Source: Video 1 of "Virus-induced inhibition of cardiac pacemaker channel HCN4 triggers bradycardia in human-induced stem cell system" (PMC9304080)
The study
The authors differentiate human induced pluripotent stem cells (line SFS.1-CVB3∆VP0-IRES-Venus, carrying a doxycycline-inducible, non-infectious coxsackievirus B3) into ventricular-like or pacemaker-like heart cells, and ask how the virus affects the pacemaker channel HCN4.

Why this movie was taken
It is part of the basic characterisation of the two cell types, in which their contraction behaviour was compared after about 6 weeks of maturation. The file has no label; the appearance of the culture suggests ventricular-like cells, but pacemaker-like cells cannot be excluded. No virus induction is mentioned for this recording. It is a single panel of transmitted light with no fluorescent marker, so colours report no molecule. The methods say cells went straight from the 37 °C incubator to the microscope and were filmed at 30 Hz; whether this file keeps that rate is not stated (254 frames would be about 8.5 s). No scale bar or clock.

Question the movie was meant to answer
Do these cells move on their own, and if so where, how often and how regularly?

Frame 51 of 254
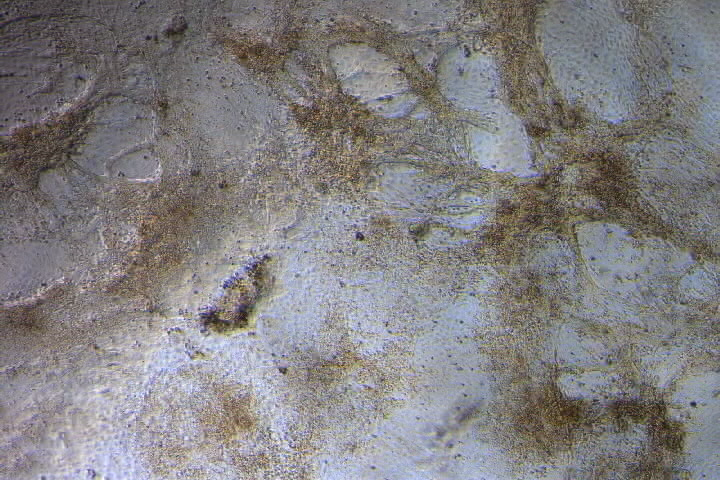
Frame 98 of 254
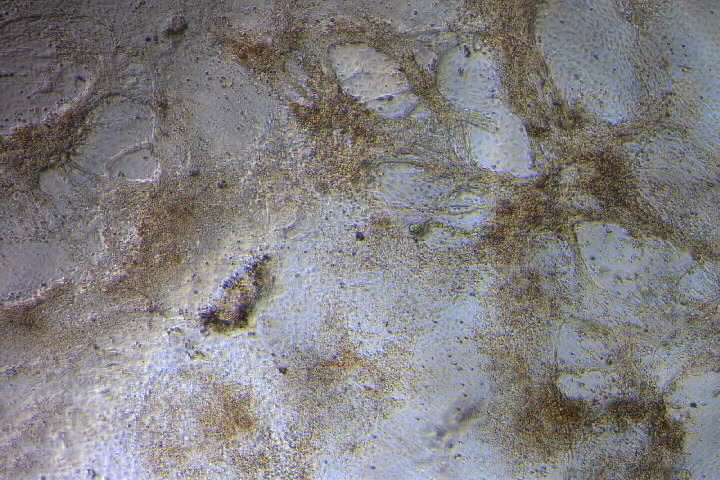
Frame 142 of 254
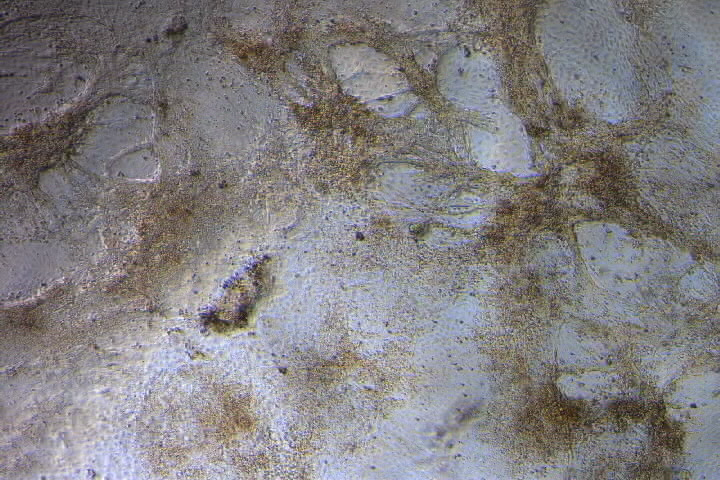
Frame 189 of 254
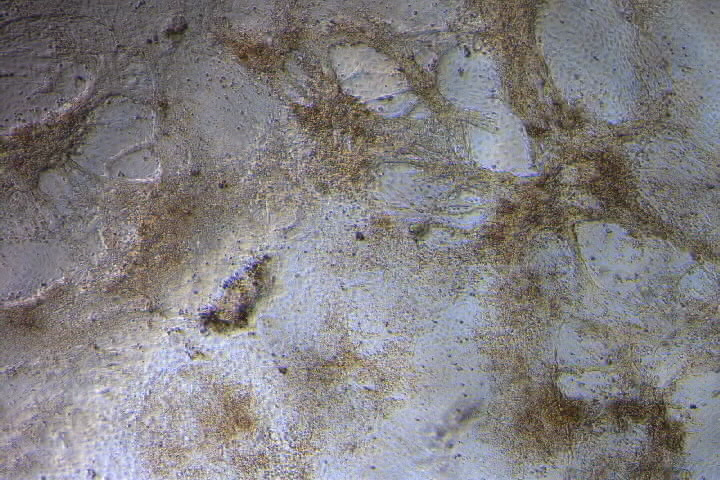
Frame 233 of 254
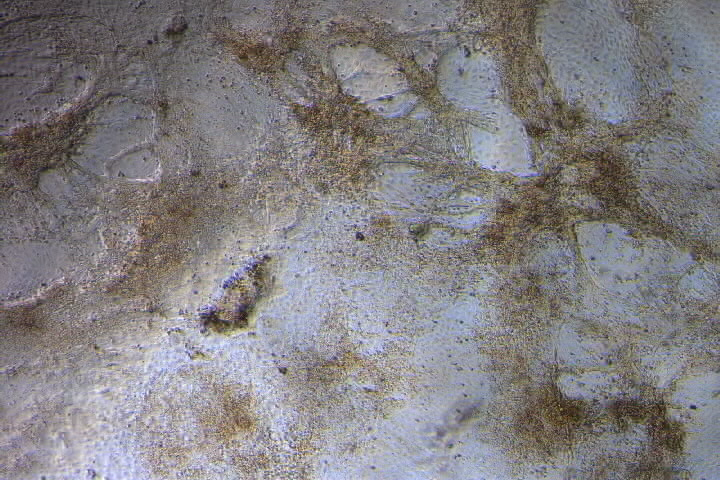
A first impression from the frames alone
Second territory's skipped beats resemble Wenckebach-type conduction from the hub. Seen: taken from the notes' onset times (about one frame of error), each second-territory beat from frame 37 starts about 6 to 12 frames after a hub beat, and none starts in the first five frames after one. Its intervals fall into two groups, about 15 to 17 frames or about 25 to 29, with nothing between. The long ones are shorter than two hub cycles. From frame 66, hub beats are answered as yes yes no, yes yes no, yes yes yes no, yes no, yes. Lags after a skip are about 9, 8, 10 and 6 frames. When the territory has only just fired, they are mostly 9 to 11. Known: in Wenckebach conduction, delay depends on recovery, a beat is dropped, the next delay is shorter and the pause is less than two cycles. Inference: the territory may be driven late by the hub through a weak link, so its apparent lead over the next hub beat would be a lag from the previous one. The notes kept this and two weakly coupled pacemakers level; the two interval groups favour conduction. Against it: the hub beat near 13 is not answered despite a rest, the lag after frame 66 is among the longest, and lags do not rise in every group. A delay of 0.2 to 0.4 s (if 30 Hz) is also very long for one field.

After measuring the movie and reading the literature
Slower heart-cell patch loosely follows faster neighbour
In one dish of lab-grown human heart cells, all 11 timed beats of a left-hand patch came late after a beat of a faster neighbouring network, but a chance model gives the same Wenckebach-like pattern about half the time, so how the two are linked is untested.

The culture contains two contracting tissues with different rhythms. A hub network in the centre and right contracts every 14.6-14.7 frames, apart from one 23.5-frame pause and some early irregularity. A second territory at the upper left contracts as a unit and skips beats. Its ten intervals fall into two groups, five of 15.9-16.7 and five of 24.1-28.3 frames, and 11 of 11 timed onsets come 7.3-13.2 frames after a hub beat. The reader's timing, grouping and answer pattern are confirmed. With sub-frame timing lags rise in 6 of 6 consecutive steps and fall after 4 of 4 skips, tidier than the reader thought.

That tidiness is not diagnostic. Shuffling the territory's own intervals gives the same sawtooth in 56% of surrogates, because a cycle of about 16.3 frames beside one of 14.6 must drift later. What does stand out from chance is the restricted phase (p = 0.008-0.018), chosen after seeing these 11 beats. It suggests coupling, from the hub or from a source common to both.

Evidence on the kind of coupling is divided. For conduction: when the hub paused for 23.5 frames the territory paused for 24.1, and lag falls with recovery (rho -0.80, n = 10). Against it: short intervals are nearly fixed (SD 0.3); recovery times of missed and answered beats overlap; the lag after the hub's pause stayed long; the hub beat at 12.7 went unanswered after rest; and in 10 of 10 beats motion began at the territory's left, lower-left and strand side, before the hub-facing part, at three thresholds. That order suits a local focus or entry from outside the field. It is only 0.3-0.9 frame, and contraction stands in for voltage. Forward models of conduction and of a phase-reset oscillator both fail to beat surrogate hub trains; given which beats were answered, recovery-lag and own-cycle predictions tie (RMS 1.42 and 1.51).

I lean to a weakly coupled territory with its own repetition time (about 45%), with one-way Wenckebach conduction a live rival (about 25%). Mechanism is untested; pacing or silencing the hub, or cutting between the tissues, would decide.

The other movie beats 1:1 in 7 of 7 regions but seems to be the other cell type. The paper mentions only occasional single-beat irregularities and plots one trace per cell type. Fig. 1e suggests 12-16 frames per second, making the lag about 0.45-1.1 s (inference). Intermittent entrainment with one Wenckebach-like case (PMC12477673) and phase resetting (PMC12900431) are known in hiPSC heart cells, so this is one more case of a known kind.

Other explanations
1. One-way Wenckebach conduction from the hub, about 25%. For: lags rise 6 of 6, fall after 4 of 4 skips; lag-recovery rho -0.80, n = 10; hub pause 23.5 followed by 24.1; recovery model RMS 1.42 overall against 1.51 for own cycle, a tie. Against: the sawtooth is common by chance (56%); full forward model no better than surrogate hub trains (20% as good) and leave-one-out error 379 versus 312 for the mean interval; missed recoveries (2.1, 2.8, 4.4, 5.1) overlap answered ones (3.4, 4.1, 4.9), p = 0.14; lag after the hub pause is 12.5 despite 11.8 frames' recovery; hub beat 12.7 unanswered after rest since about frame 5; territory starts at its far side in 10 of 10 beats; very long lag for areas that nearly abut.
2. Path or driver outside the field, about 18%. For: left-side start in 10 of 10 beats. Untestable here.
3. Independent pacemaker, about 10%. For: constant short interval. Against: locking p about 0.01-0.02; long intervals are not multiples of 16.3.
4. Passive pulling, optical or tracking artefact, about 2%. Against: territory flat through unanswered hub beats.

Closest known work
Nearest: PMC12477673 (Huethorst 2025; opened by keyword). hiPSC-CM engineered tissue on rabbit heart shows intermittent entrainment, mostly ratios 2:1 to 4:1 (one mean 1.6:1), and a Wenckebach-like increasing delay in at least one preparation that failed the Rayleigh test. Same: irregular following of a faster driver, Wenckebach-like delays unresolved. Different: host heart drives an implant; calcium and ECG. Left as new: two territories of one unperturbed culture, seen by contraction, in one movie.
PMC12900431 (2026; opened): hiPSC-CM spheroids as phase-reset oscillators, N:M rhythms, modulated parasystole with delay. Same: the alternative mechanism. Different: optogenetic pacing, voltage.
PMC3123623 (opened by keyword): cardiomyocytes joined by fibroblasts, slowed propagation and loss of synchrony; delays only ms.
PMC5339708 (opened by keyword): activation maps of hESC-CM sheets; no Wenckebach hit.
PMC8178324, PMC5684290: abstracts only; synchronisation background.

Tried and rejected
Artefacts rejected: duplicate frames or splices, optical-flow dependence, passive pulling. Diagonal brightness streaks and drifting specks exist; the streaks lie outside the measured regions. A check crashed, rerun as a check. Conduction and phase-oscillator forward fits fail against surrogates. My earlier statement that the second territory ignores hub variation held only for 5 short intervals; adding the hub pause reverses it. Back-effect on the hub (intervals 15.0 with versus 14.2 without a second-territory beat, p = 0.02) depends on leaving out the 23.5 pause and is not claimed. Searches: checks.

